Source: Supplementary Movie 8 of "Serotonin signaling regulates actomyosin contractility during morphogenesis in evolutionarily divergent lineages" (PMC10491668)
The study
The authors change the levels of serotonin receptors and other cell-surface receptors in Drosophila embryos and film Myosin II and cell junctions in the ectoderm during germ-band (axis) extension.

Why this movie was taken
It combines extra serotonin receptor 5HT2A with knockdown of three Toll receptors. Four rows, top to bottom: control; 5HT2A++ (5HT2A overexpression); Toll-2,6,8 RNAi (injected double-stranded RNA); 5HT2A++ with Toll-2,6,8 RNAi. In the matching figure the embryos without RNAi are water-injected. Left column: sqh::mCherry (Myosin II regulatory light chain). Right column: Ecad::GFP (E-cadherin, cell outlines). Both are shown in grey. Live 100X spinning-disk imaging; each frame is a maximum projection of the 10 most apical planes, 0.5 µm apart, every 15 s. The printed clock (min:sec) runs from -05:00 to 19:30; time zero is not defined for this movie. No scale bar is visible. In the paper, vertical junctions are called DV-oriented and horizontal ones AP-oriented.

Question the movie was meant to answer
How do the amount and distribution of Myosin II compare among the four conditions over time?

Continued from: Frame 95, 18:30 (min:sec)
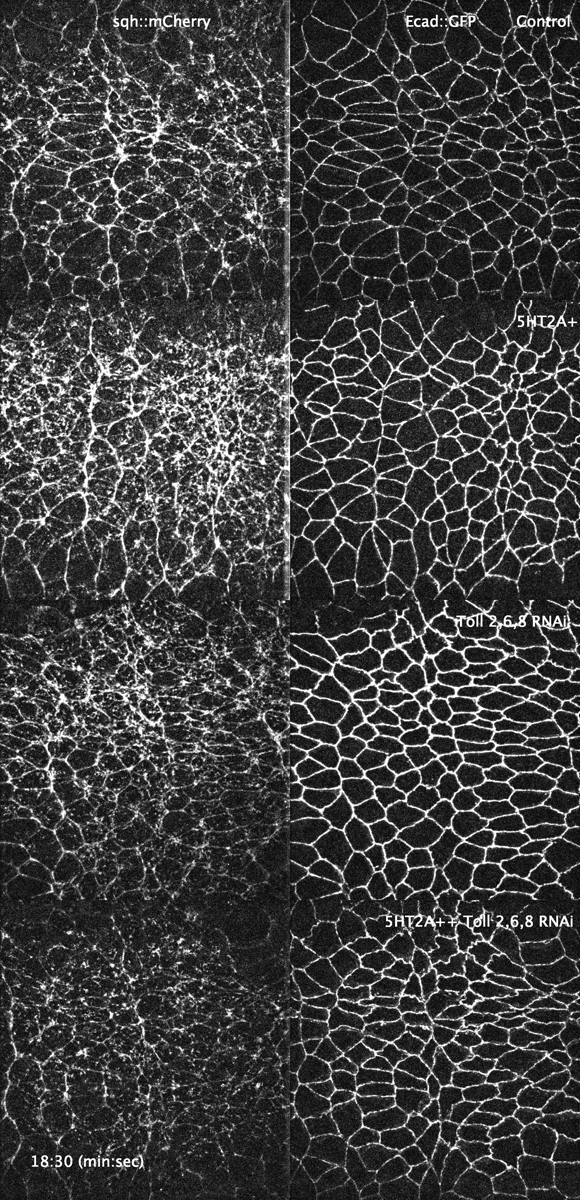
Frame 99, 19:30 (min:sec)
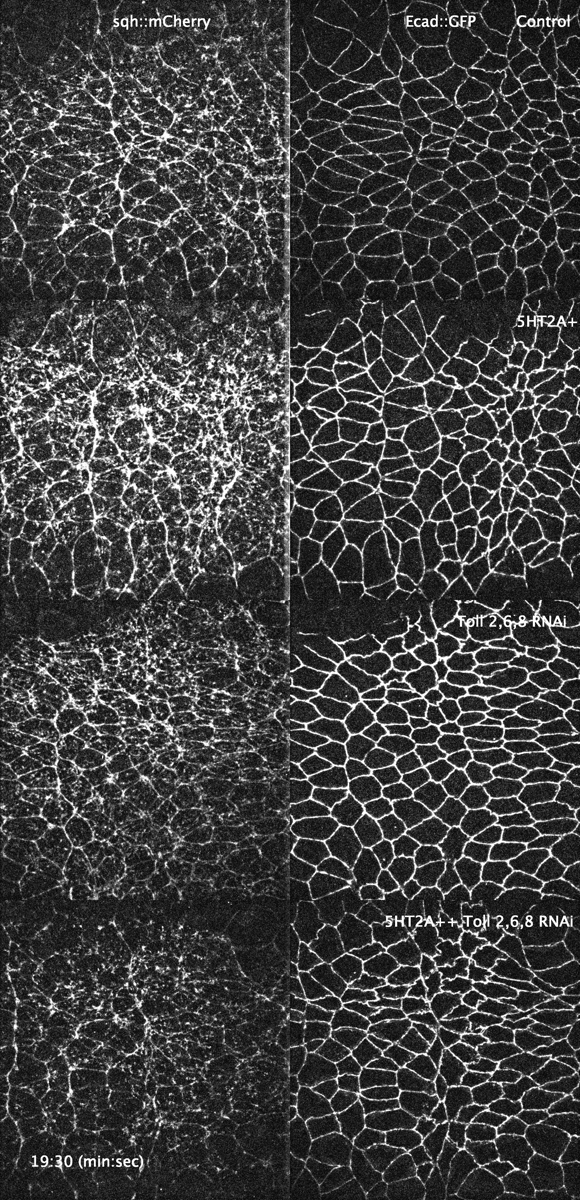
In the 5HT2A++ ectoderm, cells build a new DV-oriented contractile line beside the established cable as medial activity farther along AP disperses. A dense, star-like set of medial clusters lasts about 30 s, then breaks into finer clusters and strands. Meanwhile Myosin II thickens on the DV-oriented border of a rounded apex with sparse medial Myosin II, probably through local Rho1–Rok activation. The main cable persists, so linked junctions still outlast medial assemblies.

Control cells retain AP-elongated apices outlined by Myosin II strands, but their DV bias is gone, as expected late in extension, when wild-type polarity fades except at parasegment boundaries [PMC9687003]. Toll-2,6,8 RNAi cells keep a DV-oriented line and are the most AP-elongated. Cells of the combined condition keep their dim multicellular DV-oriented line.

Across the movie, extra 5HT2A coincides with high Myosin II only where the Tolls are intact, but the DV bias does not separate the conditions: it survives in both depleted sheets. Intercalation does: per 5 min, about 6% of tracked contacts are lost in control and 5% in 5HT2A++, against 2% in Toll RNAi and 3% in the combined sheet. The receptor's effect on Myosin II level therefore appears to need Toll-2,6,8, although single embryos, differing stage and unverified knockdown limit the conclusion.

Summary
Ectodermal cells pull on their E-cadherin junctions with medial-apical and junctional Myosin II. In other studies, GPCR–Rho1–Rok signalling activates Myosin II and Tolls help polarize it, which shrinks DV-oriented junctions. In all four sheets cells moved about six cell diameters along DV, then increasingly along AP, and changed from DV- to AP-elongated, in control by about -02:30 but in the others only near 05:00–07:00, so control was probably further developed. Myosin II rose gradually everywhere; E-cadherin rose too, about two-fold in the three treated sheets. In 5HT2A++, medial clusters rearranged within 15–30 s, while DV-oriented cables lasted minutes. One large cell beside the main cable pulsed repeatedly (06:45, 10:15) and did not divide while it could be followed. That cable lost Myosin II and E-cadherin together near 12:30–12:45 and resealed by 13:15, with another gap at 14:15. Toll-2,6,8 RNAi cells kept one DV-oriented Myosin II line from about 04:00 until it faded at 16:00–17:00. Combined cells stayed dim but kept a DV-oriented line from about 08:30 to 19:30.

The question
Partly answered. Myosin II was highest in 5HT2A++ throughout, medially and at junctions. Compared when mean cell shape is isotropic, which reduces the stage difference, it was about 1.8 times control in 5HT2A++, similar to control in Toll RNAi, and about 0.8 times control in the combined sheet. Extra 5HT2A therefore did not raise Myosin II when the Tolls were depleted, consistent with the receptor's effect requiring them. Distribution differed less: DV-oriented junctions were about 1.2–1.5 times as bright as AP-oriented ones in every sheet for most of the movie, and control lost this bias by 19:30. Single embryos, display intensities with some saturation in 5HT2A++, uncertain staging and focus changes limit this. Knockdown and receptor levels are not shown, nor is the mechanism.

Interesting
1. In 5HT2A++, E-cadherin opened a gap on the main cable where Myosin II broke, and resealed within about 45 s (12:30–13:15; again at 14:15). High tension may overload adhesion, or the junction may dip out of the imaged planes. The observation is fairly secure, the cause is not. Test: deeper stacks with a membrane marker, and laser cuts to measure cable tension.

2. Cells exchanged neighbours about three times less often in Toll RNAi than in control or 5HT2A++, and somewhat less in the combined sheet, while both depleted sheets stretched strongly along AP. 5HT2A++ cells stretched least. Exchange may relieve AP stretching; in wild type it supplies about two-thirds of extension [PMC11081494]. Moderate confidence, because stage differs. Test: track exchange and shape in many staged embryos.

3. DV-oriented Myosin II lines lasted for minutes on particular boundaries despite Toll depletion. They could be parasegment boundaries, which keep Myosin II without these Tolls [PMC9687003], or reflect incomplete knockdown. Low to moderate confidence. Test: add a parasegment marker and measure knockdown.

